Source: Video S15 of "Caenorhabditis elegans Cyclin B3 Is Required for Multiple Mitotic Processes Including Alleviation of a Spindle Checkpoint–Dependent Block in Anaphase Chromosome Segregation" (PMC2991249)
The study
The authors deplete CYB-3 by feeding worms double-stranded RNA, film or fix early embryos, and test what this cyclin does in cell division, including its relation to the spindle assembly checkpoint and the motor dynein.

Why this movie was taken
It is the control for the checkpoint-protein imaging. One one-cell embryo from a control(RNAi) (empty L4440 vector) hermaphrodite of strain OD110 is filmed by spinning disk confocal. Green is GFP::MDF-2, the worm Mad2 checkpoint protein; red is mCherry::histone H2B, marking chromosomes. Single panel, both channels overlaid; Video S14 is listed as a GFP-only control movie. The methods give images every 30 s and Z-sections of 1 µm; playback is 2.5 frames/s. No clock, label or scale bar is visible in the two frames supplied. Identification rests on the caption and file order; the stage and orientation of the embryo in these frames are not labelled and are uncertain.

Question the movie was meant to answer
Where is MDF-2 relative to the chromosomes in a control embryo, and does its location change over time?

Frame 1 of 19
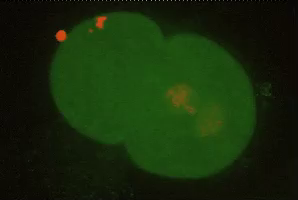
This one-cell C. elegans embryo is probably in prophase, with its egg and sperm pronuclei coming together before the first mitosis. Both histone-marked nuclei lie close together in one half, and the deep waist fits the pseudocleavage furrow, a transient actomyosin constriction that later relaxes, rather than cytokinesis. The compact histone bodies at the opposite end are probably polar bodies, the discarded products of female meiosis. They usually mark the anterior, so the pronuclei would be meeting in the posterior half, the oocyte pronucleus being the one nearer the polar bodies. Its chromatin already forms threads, so condensation is under way; the other's is fainter, perhaps because it lies partly out of focus.

MDF-2 (Mad2) is a checkpoint protein. From other work, unattached kinetochores convert Mad2 into a form that restrains Cdc20, and so delays the anaphase-promoting complex until chromosomes attach to the spindle. Here GFP::MDF-2 fills the cytoplasm, with perhaps a slight excess in the pronuclei but no distinct foci on chromosomes. That is expected before nuclear envelope breakdown, when spindle microtubules have not yet reached the kinetochores.

The control asks whether MDF-2 gathers on chromosomes during a normal mitosis, the baseline for judging embryos lacking CYB-3.

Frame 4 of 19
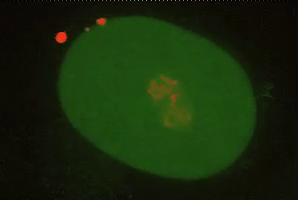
The zygote has let its furrow relax and is now centring its pronuclei, so it is still preparing for mitosis. The waist opens first on one side, then on the other, until the outline is a smooth oval with no division. This confirms pseudocleavage, whose cortical contraction subsides as the early polarising flows end.

Meanwhile the two pronuclei draw closer and travel together from the posterior half toward the embryo's middle. The line joining them also begins to turn away from the long axis. From other work, dynein pulling on microtubules of the sperm-derived centrosomes drives this centration and rotation, which brings the unlabelled centrosomes, and so the future spindle, onto the long axis.

Histone-marked threads sharpen in both pronuclei, consistent with advancing prophase condensation, though focus may contribute. The chromosome sets remain separate. GFP::MDF-2 stays diffuse, with a faint haze around the chromatin suggesting slight pronuclear enrichment, but no chromosomal foci: there is still no visible sign of checkpoint recruitment.

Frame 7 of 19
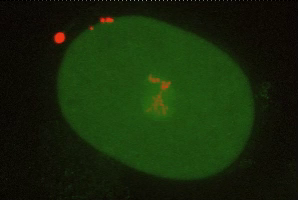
The zygote has finished bringing its pronuclei to the cell centre and is probably crossing from prophase into prometaphase. The pronuclear pair moves toward the anterior and keeps turning, so the line joining the two lies much more across the long axis. This fits continued rotation of the unlabelled centrosomes onto that axis.

The histone-marked threads shorten into rods, still spread through two round pronuclear areas. In the last step they gather into a smaller, more connected cluster. That abrupt gathering suggests the envelopes have become permeable and microtubules have begun to capture chromosomes, although neither is labelled and focus could contribute. No metaphase plate has formed.

GFP::MDF-2 rises steadily inside both pronuclei while the rods are still spread, probably through nuclear import. In the GFP-only version of this recording, its level over the chromosomes climbs from about 14% to 32% above cytoplasm by frame 6. It then slips to about 28% and covers less area as the chromosomes gather. The haze fills the pronuclear area beyond the chromatin and forms no chromosomal foci, so it looks like a local pool rather than strong kinetochore recruitment. In other C. elegans embryos, GFP-tagged Mad1 and Mad2 stay diffusely around mitotic chromosomes after envelope breakdown, resembling a spindle matrix (PMC13104992); such retention could explain why the pool persists here.

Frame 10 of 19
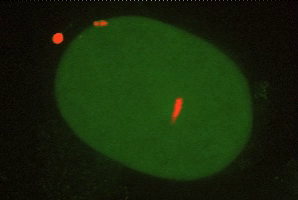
The zygote has aligned its chromosomes into a metaphase plate and begun moving it toward the posterior. Within one frame, the scattered maternal and paternal sets merge into a single band, as expected once spindle microtubules capture them. The histone-marked band then narrows into a dense bar lying roughly across the long axis, so the unlabelled spindle probably lies near that axis. No sister chromatids have visibly separated.

The plate stays near the cell centre while it compacts, then shifts posteriorly in the last step by about 8% of the cell's length. In other work, stronger dynein-dependent pulling from the posterior cortex displaces the spindle this way, making the first division unequal.

GFP::MDF-2's local haze outlasts formation of the band. In the GFP-only version of this recording, it is still about 24% above cytoplasm over the chromosomes when the band first forms. It drops to about 14% and then 11% as the plate compacts and shifts. The remaining haze stays wider than the chromatin and travels with it, which fits retention around the spindle better than simple escape at envelope breakdown. Cytoplasmic signal dims by only 1 to 2%, so bleaching does not explain the loss. No foci line the plate; one bright spot lies well away from it in the cytoplasm. The missing foci fit prompt kinetochore attachment, although weak or brief recruitment could escape detection.

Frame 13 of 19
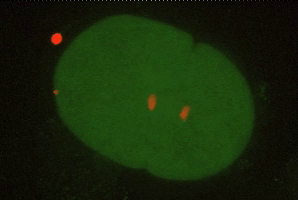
The zygote has passed from metaphase into anaphase and started cytokinesis. The plate splits cleanly into two parallel histone-marked sets with no visible laggards, so cohesion was evidently lost nearly synchronously, probably by separase once the anaphase-promoting complex became active. Most of the separation occurs in the first step, then it slows while each set becomes shorter and rounder. The line joining the sets also swings back and forth, consistent with spindle rocking, which in other work depends on dynein-based cortical pulling.

The cortex then furrows on both sides, deeper on one. Its plane passes between the chromosome sets and slightly posterior to the cell's middle, so the anterior daughter will be larger. Unlike the earlier pseudocleavage, this furrow follows chromosome separation. In other work, spindle signals activate RhoA and actomyosin there.

Meanwhile the histone bodies on one anterior flank leave the focal plane, and a small one appears on the opposite flank. The surface may be rotating about the long axis, as zygotes do around this stage (PMC6803361).

GFP::MDF-2 loses the rest of its haze. In the GFP-only version, about a tenth above cytoplasm remains as the sets part, and none is detectable by the time the furrow forms. No foci mark the separating sets. That fits a silenced checkpoint, although diffuse signal alone cannot report checkpoint activity.

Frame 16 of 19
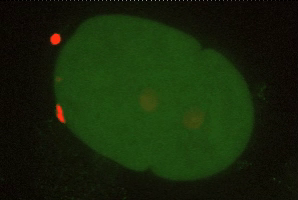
The embryo is leaving mitosis: its two chromosome sets decondense and probably become daughter nuclei. Over about 90 s, each compact histone-marked bar swells into a faint, rounded area, first broader, then nearly circular. The same histone spread through a larger volume explains much of the dimming. Falling CDK activity and phosphatases probably allow chromatin to loosen and envelopes to reform, though no envelope is labelled. The sets also move farther apart, mainly by posterior displacement.

Cytokinesis is not visibly complete. The shallower notch catches up with the other, then both persist between the nuclei with little further deepening, although closely pressed, unlabelled membranes could hide deeper ingression.

The elongated histone-bright body, probably the second polar body, comes into focus on the anterior flank opposite its earlier position, with its small companion beside it. The outer polar body stays put. The change of flank fits rotation of the zygote's surface about the long axis, known from other dividing one-cell embryos (PMC4269833). In the last step the two bodies part: the elongated one slides along the surface toward the furrow, which rotation alone would not produce. Cortical flow from the pole toward the contractile ring, seen in other embryos (PMC10709429), could carry it.

GFP::MDF-2 remains diffuse, with no chromatin foci or clear nuclear excess, so the prophase enrichment has not visibly returned.

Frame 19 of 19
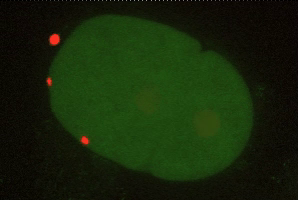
The embryo continues into interphase as its daughter nuclei enlarge and their chromatin decondenses further. Over about 90 s the histone areas become broader, paler and more uniform. The posterior nucleus moves toward its pole while the anterior one barely shifts. The anterior nucleus looks fainter and less distinct, probably because it lies partly out of focus, so their sizes cannot be compared.

The furrow notches persist, but one becomes shallower. Regression is possible, but daughter cells pressing together after ingression could also flatten it. No complete boundary is visible, so completion of cytokinesis remains unproven.

The elongated histone body slides farther along the anterior daughter's surface toward the furrow, then slows, as waning cortical flow would predict. Its small companion, out of focus for a frame, comes back into view near the anterior pole and moves slightly the other way. The two therefore do not ride one rigid rotation. Which is the second polar body and which a fragment remains uncertain.

GFP::MDF-2 stays diffuse, without chromatin foci. The posterior nucleus may hold a few percent more than its surroundings, but uneven cytoplasm gives similar differences. Across this control division, the only evident relocation was the transient haze around early mitotic chromosomes; strong kinetochore recruitment was never visible.

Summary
Times assume 30 s per frame, with frame 1 as zero. The zygote joins two parental genomes on one spindle and then divides asymmetrically. At the start it is in prophase, with pronuclei close together in the posterior half and a pseudocleavage furrow that relaxes by 1.5 min. The pronuclei reach the centre and turn across the long axis by 2.5 min, while their chromosomes condense into rods. By 3.5 min both sets form one band, which compacts into a plate and shifts posteriorly by 4.5 min.

Sister chromatids separate between 4.5 and 5 min without visible laggards, and a furrow is visible between the sets by 6 min. By 7.5 min the chromatin has loosened into rounded daughter nuclei, and it is paler still at 9 min. No complete cell boundary is visible, so cytokinesis remains unproven.

GFP::MDF-2 is mostly cytoplasmic throughout. Its excess around the chromosomes peaks near 2.5 min, persists through plate formation and disappears during anaphase. In other work, dynein drives pronuclear centration and much of spindle positioning; neither dynein nor microtubules are labelled here.

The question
The movie answers partly. GFP::MDF-2 does change location. In the GFP-only version of this recording, it is about 13% above cytoplasm in the pronuclei at the start and about 32% above over the condensed chromosomes at frame 6. It is still about 24% above when the chromosomes first form a band (frame 8) and 11% at metaphase and early anaphase (frames 10 and 11). It is undetectable by frame 13 and does not clearly return in the daughter nuclei.

The haze extends beyond the chromatin, and no foci mark chromosomes at any stage shown. This control therefore gives no evidence of strong or lasting kinetochore recruitment, as expected if attachment is prompt. Weak or brief recruitment between 30 s images, or outside the focal depth, cannot be excluded, and location alone does not measure checkpoint activity.

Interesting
1. The inner anterior histone bodies change flank during anaphase (frames 11 to 14) while the outer polar body stays put, probably riding rotation of the zygote about its long axis. They then part: the larger slides toward the furrow and the small one stays near the pole. Rotation alone cannot explain that, so cortical flow toward the ring may act on the larger. I am moderately confident of the rotation, less of the flow; fast volumetric imaging with a cortical myosin marker would test both and reveal handedness.

2. The MDF-2 haze may be a pronuclear pool held around the spindle. It builds before the chromosomes gather and then fades over about 3 min, following the plate. Published work describes GFP-tagged Mad1 and Mad2 staying around mitotic chromosomes in a spindle-matrix-like haze (PMC13104992). Confidence is moderate. Filming it with envelope and tubulin markers, a free-GFP control and nocodazole would separate retention from recruitment.

3. Daughter nuclei show no clear MDF-2 excess by 9 min, unlike the pronuclei at 2.5 min. Nuclear accumulation may come later in the cycle, though dim signal, uneven cytoplasm or focus could hide an early start. Confidence is low; longer imaging with a nuclear-import reporter would test it.

